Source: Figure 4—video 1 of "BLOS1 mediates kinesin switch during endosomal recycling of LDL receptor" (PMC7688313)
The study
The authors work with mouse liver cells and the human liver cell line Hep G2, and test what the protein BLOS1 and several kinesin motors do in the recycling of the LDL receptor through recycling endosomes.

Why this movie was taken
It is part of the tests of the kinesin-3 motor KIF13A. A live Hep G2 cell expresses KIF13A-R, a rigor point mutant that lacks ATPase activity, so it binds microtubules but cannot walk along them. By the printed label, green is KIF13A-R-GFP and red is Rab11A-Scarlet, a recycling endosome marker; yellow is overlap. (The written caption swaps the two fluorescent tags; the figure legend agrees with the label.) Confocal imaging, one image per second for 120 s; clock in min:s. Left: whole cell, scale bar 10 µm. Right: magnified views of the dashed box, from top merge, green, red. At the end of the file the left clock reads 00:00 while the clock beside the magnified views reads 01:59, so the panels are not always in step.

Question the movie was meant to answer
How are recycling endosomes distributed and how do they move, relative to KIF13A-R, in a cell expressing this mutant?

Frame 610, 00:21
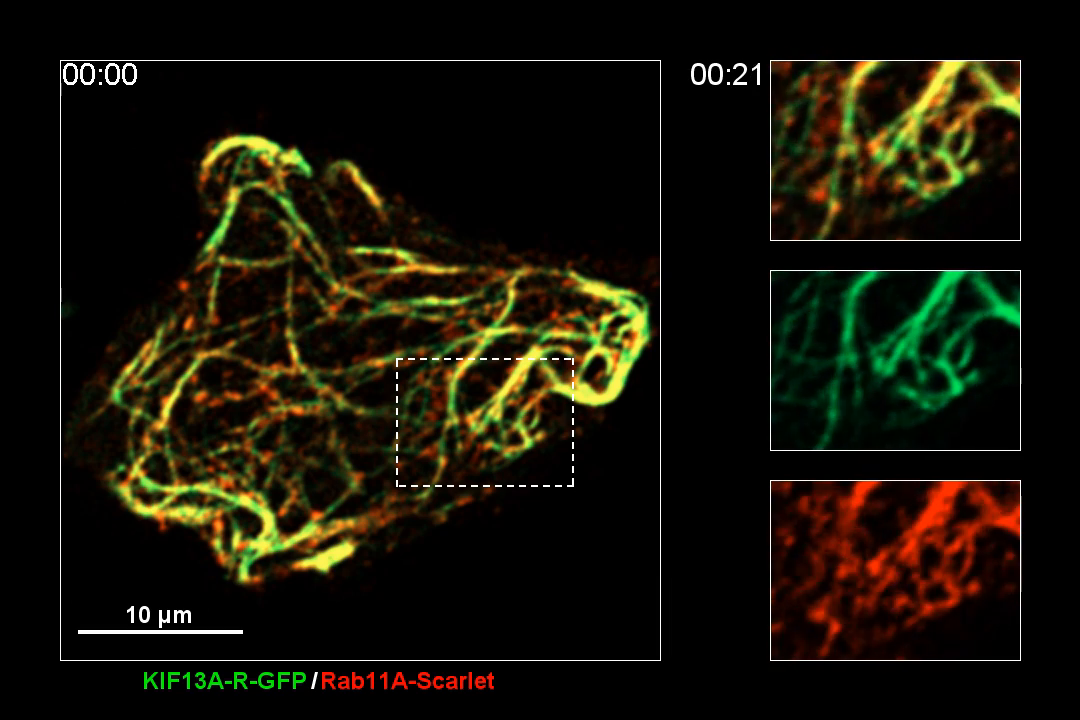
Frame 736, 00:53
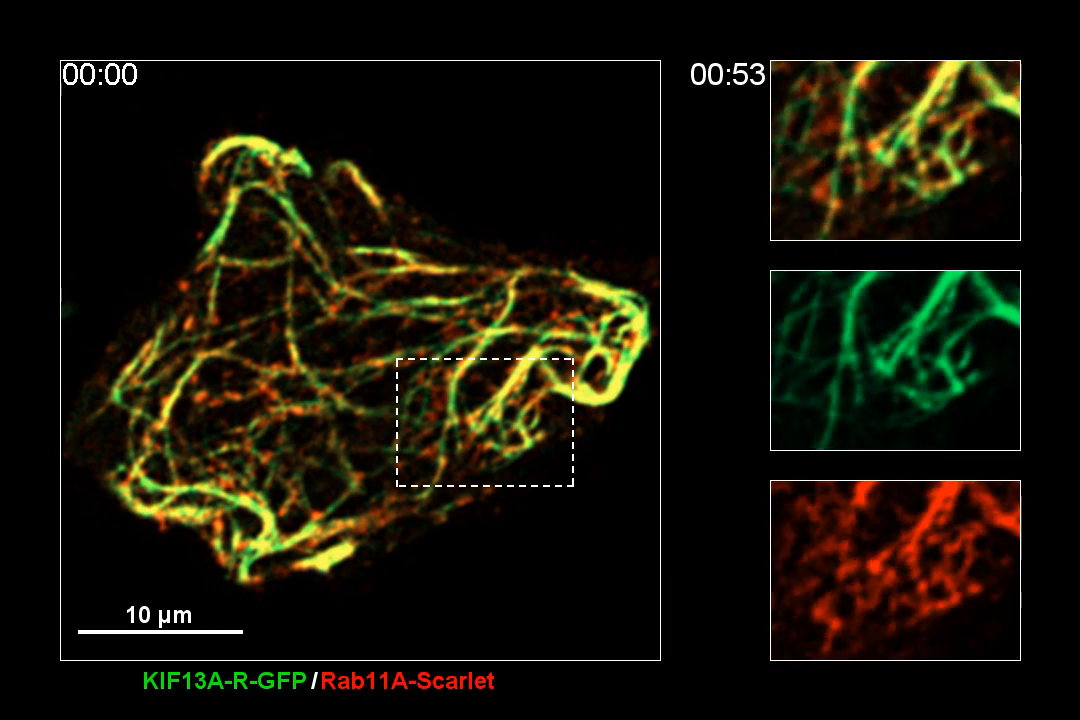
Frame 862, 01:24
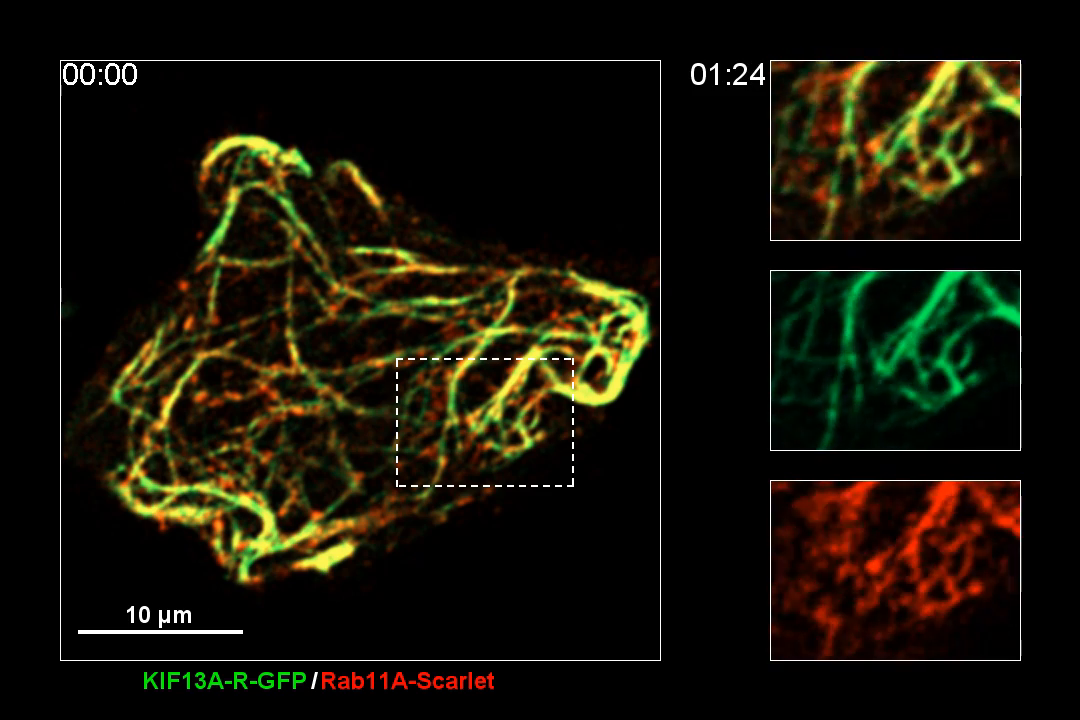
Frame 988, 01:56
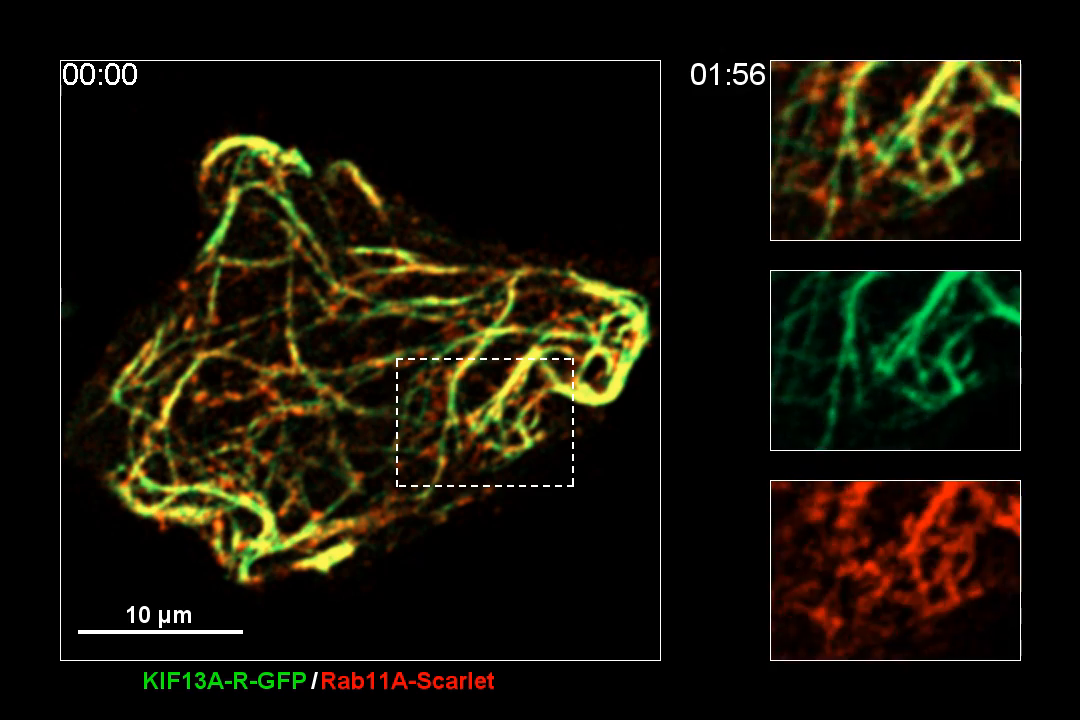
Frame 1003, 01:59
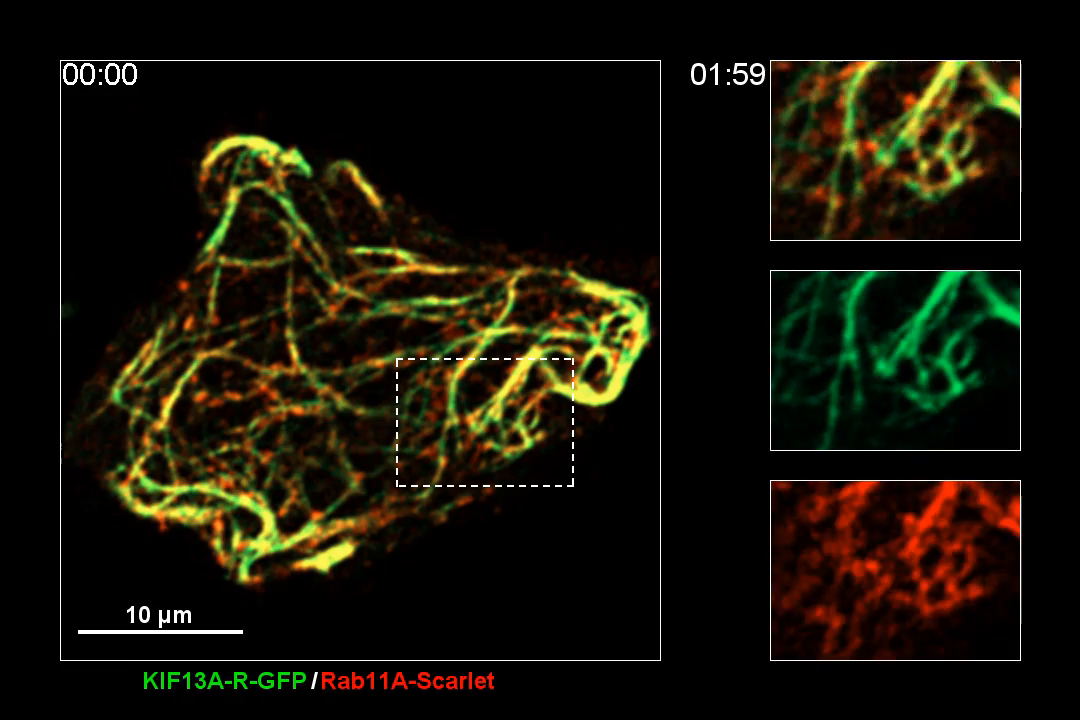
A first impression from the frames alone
Long-lived Rab11A loops that only partly follow the motor tracks. Seen: Rab11A outlines adjoining closed loops about a micrometre across that recur through the replay. Part of each outline follows KIF13A-R, while other links cross motor-poor gaps. Inference: the recycling compartment here may be a connected tubular network pinned at motor-coated points and stretched between them, instead of separate endosomes queued on tracks. Pinning without stepping could turn normally transient tubules into a stable mesh. Vesicles in a ring around another organelle, or unlabelled microtubules under the links, would look similar.

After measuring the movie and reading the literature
Lasting Rab11A loops lie mostly on motor tracks
In one cell, three small rings of recycling-endosome signal last two minutes and lie mostly on motor-coated tracks, though parts of two rings carry little motor, so the movie does not show that the endosomes have joined into a stretched membrane net.

The tests that would settle this, tubulin in the same cell, membrane exchange, and electron microscopy, cannot be run from the movie. What follows rests on three loops in one cell.

KIF13A-R grips microtubules but cannot walk. The first reader saw Rab11A, a recycling endosome marker, form lasting rings, and suggested a membrane net pinned by the motor and stretched across gaps.

The rings are real. All three of three hold their place through the replay, closed in 60 of 60 windows at a moderate threshold. Frame noise is independent, so they are not frozen frames. A stricter automatic finder caught two of three, in 48 and 32 windows.

They lie mostly on motor. At double gain the motor draws much of the same outline; 83, 86 and 93% of the three rims lie within 0.2 µm of a motor ridge, and 88% of ridge in the area, against 39% by chance. The match of hole shape is strong for one ring only: overlap 0.82 for the lower, 0.60 for the lens, 0.44 for the upper. So 'part follows the motor' is fair.

Motor-poor stretches also exist, but are few: 4, 14 and 23% of the three rims. The clearest, shared by upper ring and lens, carries clear Rab11A and faint motor. No rim point is motor-free, although blur may contribute. Over the whole box, ridge away from motor is the less lasting part, 64% against 84% kept after a minute.

Other movies give context. None repeats both labels. A second KIF13A-R cell shows a motor web. Rab11A without the mutant looks mainly like dots. Automatic loop survival was not higher here than in those controls at ten seconds (0.43 against 0.47 and 0.50), so I cannot claim that the mutant stabilises loops.

The source paper offers the ordinary explanation. It reports recycling endosomes anchored on KIF13A-R microtubules and almost static. Its figures show closed loops in both tubulin and motor, Rab11A following looping bundles in another cell, and microtubules that the motor leaves bare. Fig 4h is this cell. I found no description of rings.

My inference, about 75%, is stalled endosomes on looped tracks. A connected net remains possible at about 10%; a motor that cannot step is not an obvious tubule builder. Whether each ring is a tube or a crowded row is untested. What is left as new is a small descriptive detail.

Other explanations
(1) Continuous Rab11A net pinned at motor-coated points and stretched between (about 10%). For: unbroken outlines in averages, the motor-poor stretch in 2 of 3 loops. Against: no motor-free span; box-wide, off-motor ridge is the less lasting part (0.64 against 0.84 kept at 60 s, chance 0.23); tubule making is tied to an active motor domain, and the paper's KIF13A-ST truncation shortens tubules (Fig 4g). Exchange untested.
(2) For the motor-poor stretch alone: lightly coated or uncoated microtubules (about 55%). For: KIF13A-R binds only some microtubules (Fig 4-supp 2a, Fig 6-supp 1f). Against: no tubulin label in this cell.
(3) For that stretch alone: blur and clustering of separate vesicles (about 30%). For: smooth confocal picture. Against: it persists in averages. The remaining 15% for that stretch is real bridging membrane.
(4) Vesicles ringing another organelle (about 5%): interiors are unlabelled, so untested; the motor outline is enough for the lower loop.
(5) Green bleeding into red (about 3%): red:green spans 0.59-2.37 (5th-95th percentile) on motor structures and fluctuations correlate 0.14.
(6) Sharpening or frame artefact as sole cause (<5%): loops persist over frames with independent noise; sharpening itself not testable.

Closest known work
Nearest: PMC7688313 (source, opened in passages plus the figures listed): same cell, same retention on rigor-motor microtubules and near-stasis, looped bundles visible. Left as new: only the description of three lasting loops and the motor-poor stretch in two of them.
PMC9081326 (KIF13A review, opened by keyword): KIF13A binds Rab11A and makes recycling tubules, with the motor domain needed. Differs: no rigor-mutant loops in the passages returned.
PMC6280653 (Rab22A, BLOC-1/2 and KIF13A, opened by keyword): Rab11A-positive KIF13A tubules in HeLa, counted; cites an extended tubular network with dominant-negative Rab11. Differs: active motor, no closed loops on rigor motor in the passages returned.
Guardia 2016, Nakata and Hirokawa 1995 and Delevoye 2014, cited by the source, were not found by search and not opened.

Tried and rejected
My first draft said the motor closes the upper loop in 55-60 of 60 windows up to level 40; the hole-overlap test showed that at 40 it is a different, larger hole, so I withdrew it. Also withdrawn: that the reader's 'partly follow' is mostly wrong. Judging motor gaps at normal brightness: display too dim. Ray method: 72-94% of rays have a motor ridge within 0.2 µm, method-dependent where rays enter thick bands. Local-background hole finder undercounts. Cross-movie hole density and survival: weak, since cells, labels and display differ and immobile clumps also make holes. Bleaching negligible (red 56.8 to 55.5, green 34.7 to 33.3); saturation 1.6% and 0.4%. Repeated frames and bleed-through rejected.

